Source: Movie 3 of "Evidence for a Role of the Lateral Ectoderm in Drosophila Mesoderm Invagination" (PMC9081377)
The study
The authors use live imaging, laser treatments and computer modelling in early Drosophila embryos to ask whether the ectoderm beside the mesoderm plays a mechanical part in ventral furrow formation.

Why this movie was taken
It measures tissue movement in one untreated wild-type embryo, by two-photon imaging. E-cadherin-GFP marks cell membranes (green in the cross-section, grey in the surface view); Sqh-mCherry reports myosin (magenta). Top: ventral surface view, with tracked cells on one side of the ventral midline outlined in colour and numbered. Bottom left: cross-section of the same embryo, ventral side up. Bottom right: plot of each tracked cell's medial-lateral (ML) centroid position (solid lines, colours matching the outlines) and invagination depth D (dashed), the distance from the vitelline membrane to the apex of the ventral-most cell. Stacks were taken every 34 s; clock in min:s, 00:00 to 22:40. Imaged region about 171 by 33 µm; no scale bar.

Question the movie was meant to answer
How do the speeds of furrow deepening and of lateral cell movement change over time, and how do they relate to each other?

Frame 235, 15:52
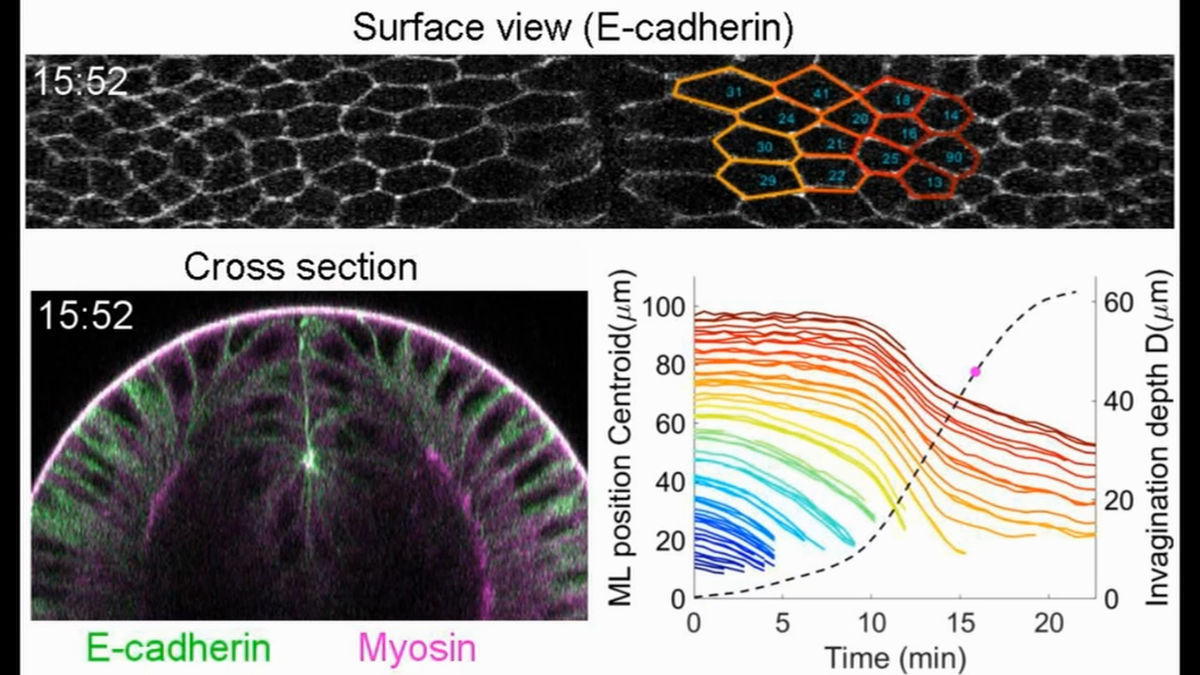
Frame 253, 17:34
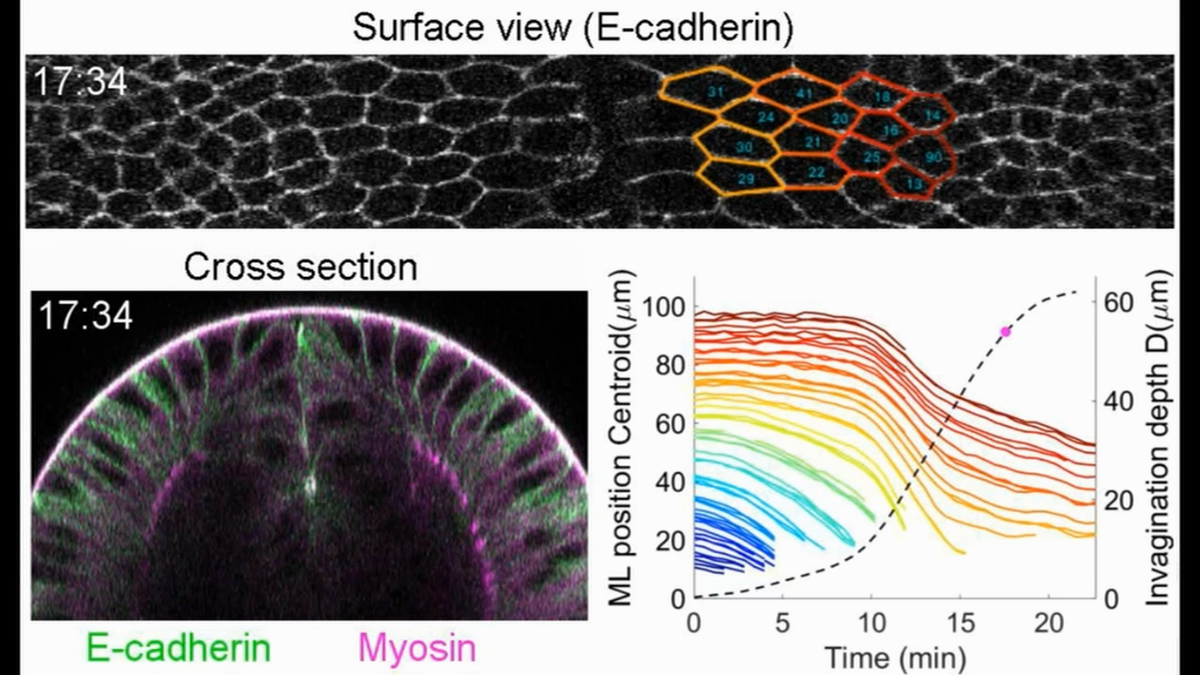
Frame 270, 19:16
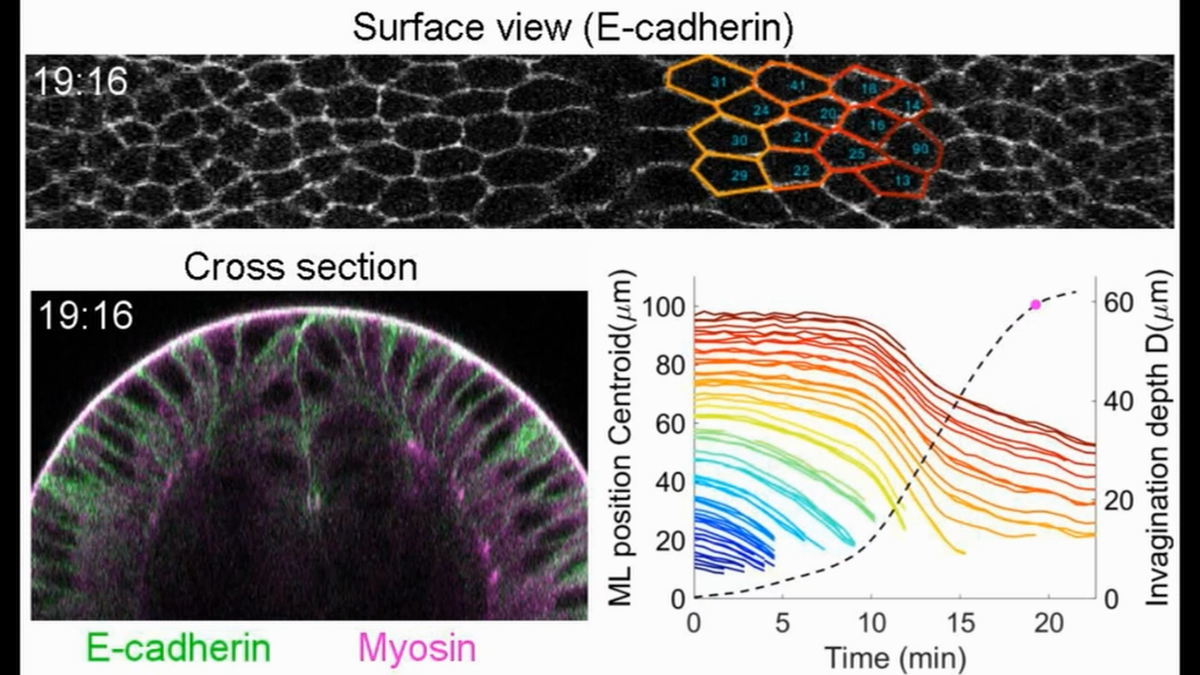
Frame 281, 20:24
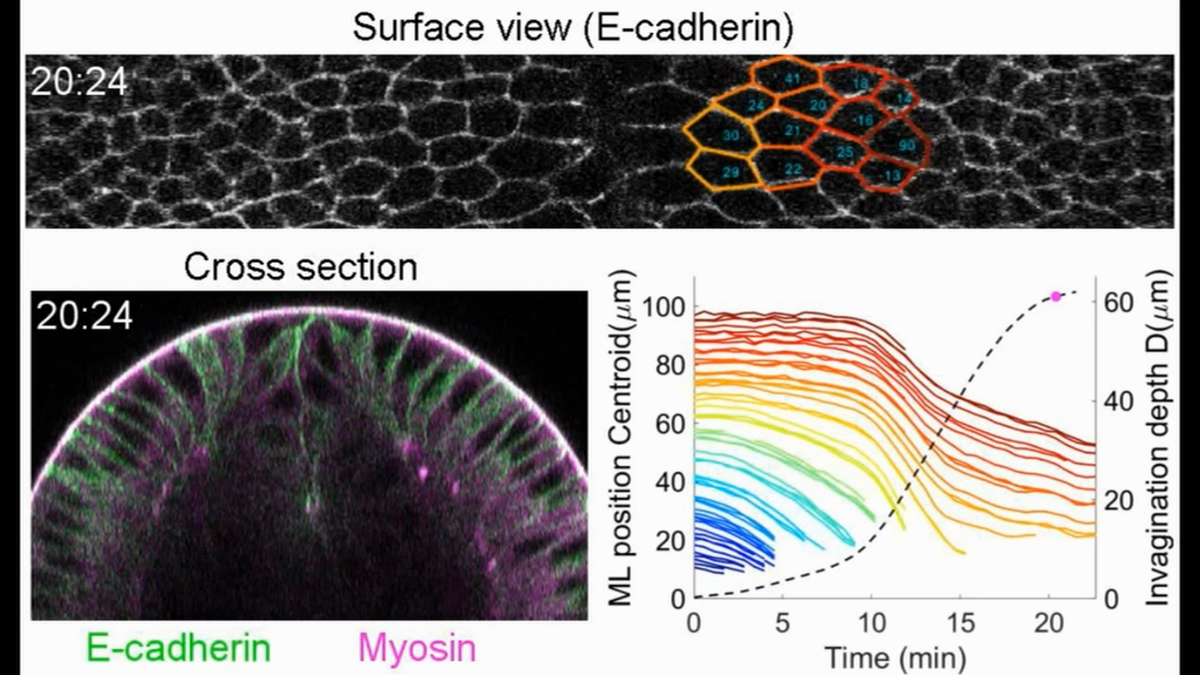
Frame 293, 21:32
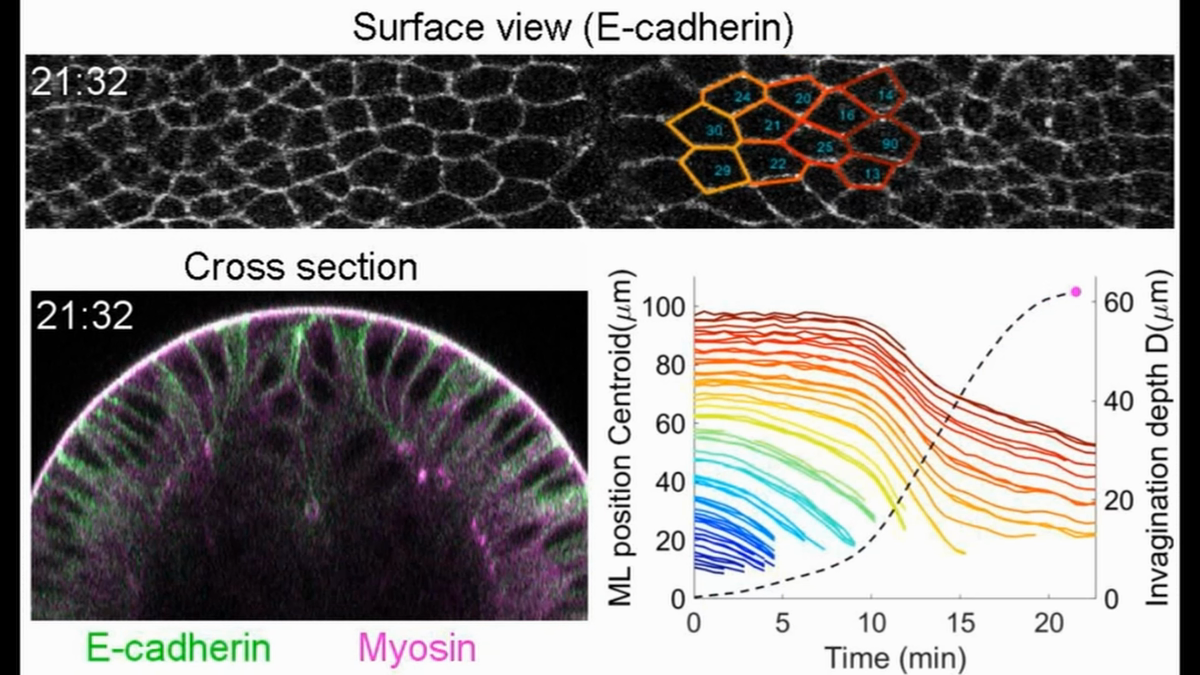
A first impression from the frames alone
Slow ectodermal convergence of roughly 2 µm/min continues while furrow speed falls from near 6 µm/min to zero. Seen in the frames: after about 15 min the outer tracks are close to straight lines until the end, with some fluctuation, while the D curve bends over to a plateau. Lateral cells on the other flank also approach the midline, so this is convergence rather than drift. Inference: the fast slide at 10-14 min tracks the furrow, but this slower component seems independent of furrow speed. It could be a second driver, such as early germband convergence or lateral expansion, already active under the fast phase. If so, it would give a minimum estimate of non-furrow ectodermal movement.

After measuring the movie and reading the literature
Flanks keep narrowing after the furrow stops
In this one fly embryo, after the ventral furrow stops deepening, the side tissue still creeps towards the belly midline because it is itself narrowing and lengthening, as expected for the known start of germband extension.

What cannot be tested comes first. These files hold one embryo at this stage. There is no furrowless mutant, no germband-extension mutant and no repeat, so the cause is inferred. My search for neighbour exchange, the hallmark of germband extension, was too small: one loss and two gains for 33 contacts.

The observation stands. Furrow speed falls from about 6 µm/min at 14-15 min to zero at 21 min. Matching image blocks, without the authors' tracks, shows tissue 72-95 µm out still approaching at about 3 µm/min on both flanks, without slowing, against 0.2 µm/min of drift. Nearer the midline the tissue does slow with the furrow, so the independence belongs to the outer tissue.

The gradient shows what is happening. During folding, inner tissue moves fastest and the ectoderm is stretched sideways: none of 28 flank-intervals narrows. After 17.6 min outer tissue is fastest and all 18 of 18 flank-intervals narrow, by nearly 4% per minute. Motion extrapolated to the midline falls from about 8 µm/min to about zero, and the inner half alone gives the same answer. The tissue lengthens from head to tail in 16 of 18 late intervals, at about 3% per minute (all). So late on, the flanks are not drawn into the furrow; they narrow and lengthen.

Among 29 followed cells, 23 become less stretched and mean area does not change. This shape change covers about 30-40% of the tissue deformation; another set of seven cells gives half, and fixed regions give more, with a fall in area. The remainder is presumably rearrangement, which I did not see directly. Early germband extension with some relaxation fits best, at about 70%. Recoil alone, a push from more dorsal tissue or the posterior pull remain possible.

The first reader's second driver is thus supported late on as a separate movement. Its presence under the fast slide, and the minimum estimate, are not: lengthening then averages zero and furrow speed plus a constant fits poorly.

The paper plots the tail in Fig. 6D without discussing it. The biology is known. Lye and colleagues described the mesoderm-driven stretch, later shrinkage and overlapping extension, which continues in twist mutants. Rauzi and colleagues saw lateral tissue move ventrally in snail twist embryos. What is left is a caution from one embryo: furrow and ectoderm accelerate together but finish separately.

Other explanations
1. Drift or flattening artefact (under 3%): motion is mirror-symmetric with 0.2 µm/min drift. A fixed distortion cannot reverse the gradient. That the surface view is unrolled is inferred (about 215 µm panel against a 171 µm region), so edge speeds may carry error.
2. Passive follow-through into the furrow (about 5% after 17.6 min; real before): 2.0-2.1 µm/min midline inflow remains at 15.3-17.6 min, then about 0. The intercept is an extrapolation from 15-20 µm out and allows up to about 1 µm/min on the right.
3. Recoil of stretched cells as the whole cause (about 20%, raised from 10%): few neighbour exchanges and less elongated cells in 23 of 29 favour it. Followed cells account for only 30-40% of shear and do not lose area, which is against; fixed-region shape and area are for.
4. Push from lateral or dorsal ectoderm (about 25% as contributor): would also narrow ML and, at constant area, lengthen AP. The compression model shows lateral units still moving late (Fig. 8F); a no-compression setting also shows slow continued motion (Fig. 7F, middle panel), so the model does not decide it.
5. Posterior endoderm pull along AP (about 30% as contributor): known at this stage (PMC4636290), not separable here.

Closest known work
PMC11081494 (Lye 2024, opened), nearest: wild-type ectoderm is stretched in DV by the mesoderm with a ventral-to-lateral gradient, peaking about 3 min into germband extension; cells shrink in DV after 7-9 min; in twist mutants the stretch is virtually abolished and AP extension still proceeds, faster. Same sequence as here. It compares genotypes; the passages I read do not set lateral speed against furrow depth.
PMC4846315 (Rauzi 2015, opened): in snail twist embryos lateral tissue still moves ventrally from 6 min, over a reduced distance. This is the first reader's proposed test and shows furrow-independent movement. It differs in treating lateral cells as a non-deforming cohort.
PMC4636290 (Lye 2015, opened): both invaginations start with germband extension; DV stretch is gone by 10 min; a separate AP pull comes from the endoderm.
PMC5843464 (Streichan 2018, opened): furrow then germband flow phases, the latter nearly area-conserving.
Search only, not opened: PMC11658770, PMC8896829, PMC9187723.
Left as new: only the relative timing in this embryo, midline inflow ending while D still rises.

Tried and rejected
Outer speed as D speed plus a constant: poor (R² 0.25-0.36); outer speed peaks at 12.2 min, D speed near 14. First cell linking lost most tracks and the script stopped; replaced by flow-guided linking. Fixed-region cell shapes and areas mix in cells entering from outside and, on the right, outlines and number labels; kept as contrary evidence only. Neighbour exchange: none among 6 contacts in the outlined patch, then 1 loss and 2 gains for 33 contacts; the linking rule may drop cells that rearrange, so it cannot exclude intercalation. My first report said area was conserved without giving the contrary region medians; corrected.

